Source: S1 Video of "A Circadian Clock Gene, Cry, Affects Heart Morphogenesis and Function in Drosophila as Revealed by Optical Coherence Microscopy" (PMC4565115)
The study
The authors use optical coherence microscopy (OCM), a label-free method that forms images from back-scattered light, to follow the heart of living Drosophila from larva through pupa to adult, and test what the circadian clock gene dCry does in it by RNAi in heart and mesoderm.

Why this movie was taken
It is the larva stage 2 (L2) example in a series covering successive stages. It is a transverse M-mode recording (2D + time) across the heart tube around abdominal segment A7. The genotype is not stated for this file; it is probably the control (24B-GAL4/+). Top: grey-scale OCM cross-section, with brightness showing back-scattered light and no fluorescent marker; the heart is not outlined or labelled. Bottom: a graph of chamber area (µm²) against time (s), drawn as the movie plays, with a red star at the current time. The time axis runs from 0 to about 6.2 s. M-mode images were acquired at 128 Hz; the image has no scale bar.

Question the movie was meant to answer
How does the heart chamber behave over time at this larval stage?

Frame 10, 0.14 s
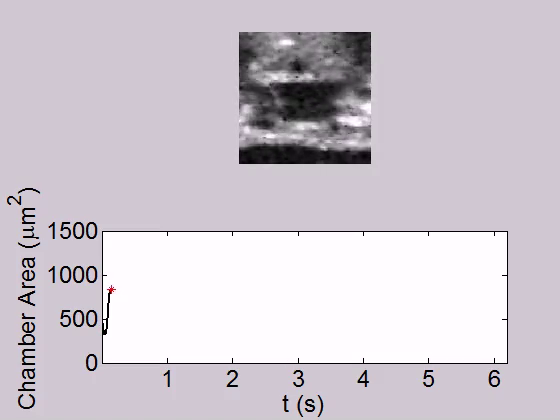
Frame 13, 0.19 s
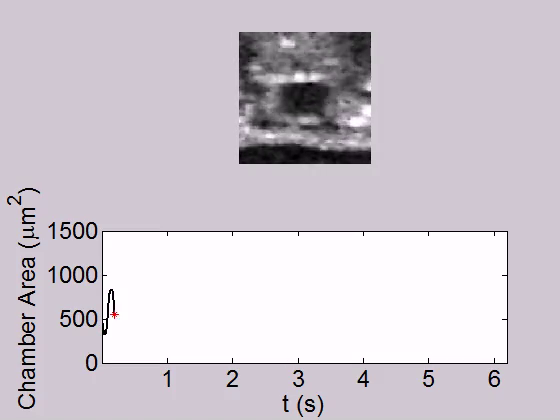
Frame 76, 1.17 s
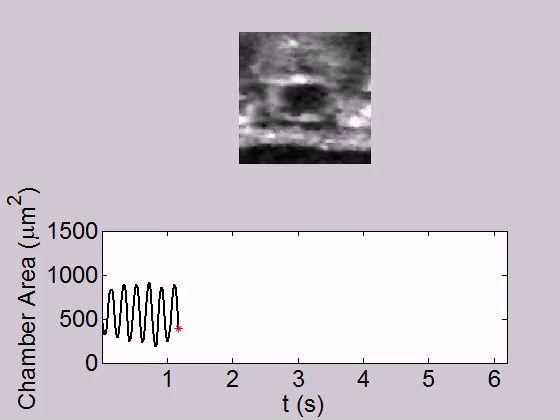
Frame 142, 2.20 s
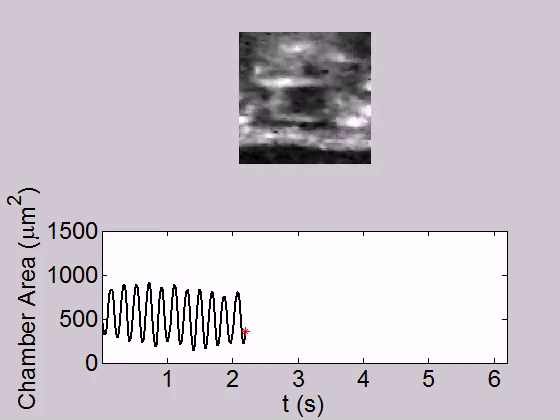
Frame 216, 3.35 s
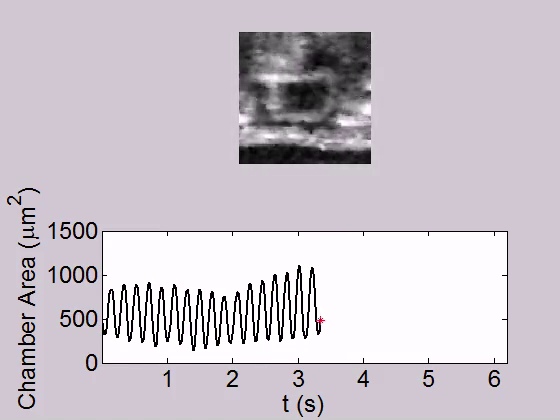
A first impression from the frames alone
Internal tissue moves toward the heart, pulses in small beat-like steps, and leaves as filling recovers. In the kymograph the bright structure steps toward the heart near 1.75 s. While close (about 1.8-2.6 s) its line is a small sawtooth with teeth roughly one beat apart, and it fades by about 2.9 s. The dark space between it and the heart is filled with scattering tissue over the same interval, and chamber maxima are lowest (about 755 µm²) near 1.9 s. Beat-spaced motion of the neighbour suggests the heart and this tissue (possibly gut or fat body) are mechanically coupled, which is stronger evidence for a compressive load than proximity alone. Load from a moving gut would be an external source of stroke variation in larval heart recordings. Coupling through hemolymph, or bulk motion of the sampled plane, is not excluded.

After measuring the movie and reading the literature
Tissue beneath a larval heart moves each beat
In two of two larval recordings (one fly larva at each of two stages), tissue lying deep to the heart moves with the heartbeat, but the one episode in which it shifts toward the heart does not track the dip in heart filling well enough to show that it squeezes the heart.

Whether the moving tissue loads the heart is the test this finding needs, and what can be measured came out mostly against it. Diastolic area starts to fall before the spot moves (920 µm² at frame 46, 841 at frame 83). It is lowest at frame 120 (761) but has recovered to 909-943 at frames 144-157, when the gap between spot and wall is smaller than before. Beat by beat, spot position does not predict diastolic area (r=-0.19, 14 beats). Labelled gut, 3D recording and a stopped heart would be needed; none can be had from these movies.

What is seen is simpler. In 2 of 2 larval movies the tissue deep to the heart moves at the beat rate. In L2 the spot moves 0.75 px rms while far and 0.99 px while near, both with coherence 0.98; cuticle moves 0.02 px. So the pulsing does not depend on closeness, which at most raises the per-beat excursion from 2.5 to 3.1 px (7 versus 5 beats of one animal, p=0.048). Two of four other deep windows also pulse clearly before the approach; two do not. In L3 the deep tissue moves 2.1 px rms with coherence 0.99 and a still cuticle, and the authors' own S2 Fig c shows such wavy lines without comment. PD4 is confounded by a moving cuticle, and the adult movie shows no resolved coupling.

Heart-driven motion is the best reading, but it is inferred from shared frequency, phase and smaller amplitude than the wall. In L2 the spot leads the near wall by about a frame, which a simple push does not predict; this did not repeat in L3. Contact and fluid coupling cannot be separated.

The slow approach is real: about 5 display px between frames 85 and 137, within a mostly sideways slide. The dark pocket is not simply filled; it moves right and then enlarges. Deep texture is then replaced while the cuticle pattern largely persists. Later filling rises to 1100-1340 µm², so some dependence on the surroundings remains possible, as do a shared pressure change or lengthwise sliding of the heart through the plane.

The paper reports group means and does not discuss neighbouring tissue. The nearest outside source opened, a review, notes that alary muscles link the heart to the exoskeleton and contact other organs, and that viscera move asynchronously with the body wall in crawling. The finding is an expected mechanical consequence, visible but unremarked in the source paper.

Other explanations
These are not mutually exclusive accounts of the filling dip.
1. Compression by the approaching tissue. For: lowest diastolic area (761, frame 120) falls during the approach and stroke area drops from 693 to 534; later, with a large dark pocket beside the heart, diastolic area is 1100-1340. Against: decline begins before the approach, filling recovers while the gap narrows further, r=-0.19, n=14 beats; later the gap reaches 21-25 px on other structures with no dip, though that tracker is unreliable there. Likelihood 0.2.
2. Body or internal-pressure change, or visceral sliding, altering both. For: distal wall, pocket and deep tissue shift together over frames 85-190. Against: cuticle line shifts less than 0.5 px; no pressure measured. Likelihood 0.45.
3. Heart sliding lengthwise through the plane. For: deep texture is replaced; cuticle pattern correlation drifts from 1.0 to 0.92 by about frame 120, 0.9 later. Against: successive cuticle blocks 0.97-0.99 without a break, lateral landmarks mostly above 0.9 (lowest 0.84, last block). The heart could still slide under a fixed body wall. Likelihood 0.3.
4. Stage vibration as source of the beat-rate motion: rejected, cuticle 0.02 px.
5. Optical path artefact: disfavoured by sign and size, from assumed refractive indices, not measured; 0.03.

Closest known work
Nearest is the source, PMC4565115 (opened): S2 Fig c displays beat-period motion of deep tissue in L3, undescribed. What is left as new is its measurement in L2 and L3, and one slide of the viscera alongside a filling dip. PMC10822924 (alary muscle review, opened in passages): alary muscles tie the heart to the exoskeleton and contact other organs; internal organs move asynchronously with the body wall in crawling; no beat-rate tissue motion or effect on filling in those passages. PMC3003684 (larval heart OCT, opened in passages): heart pauses with body movement and beats of caudal origin; concerns rate, not filling or neighbours. PMC2944847 (mosquito abdominal contraction and hemolymph, abstract only): other animal, extracardiac propulsion. The 7 searches showed no paper tracking larval viscera at the heartbeat; they match titles and abstracts only.

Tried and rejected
Red-star centroid as area read-out: biased by the trace, jumps near frame 250; replaced by trace extents in the last frame. The phases in a check still use the star read-out, which is adequate for timing only. Dark-region area leaked from about frame 157; used only for phase. Proximal-wall tracker locked to a static layer; not used. Spot tracking after about frame 200 jumps between structures; not interpreted, including its small gaps and the larger excursions at frames 181-240. Diastolic area correlates with the distal wall's position (r=-0.89, n=14), but the wall bounds the chamber, so this is not independent evidence. Lead of the spot over the wall in L2 did not repeat in L3. No duplicate frames.

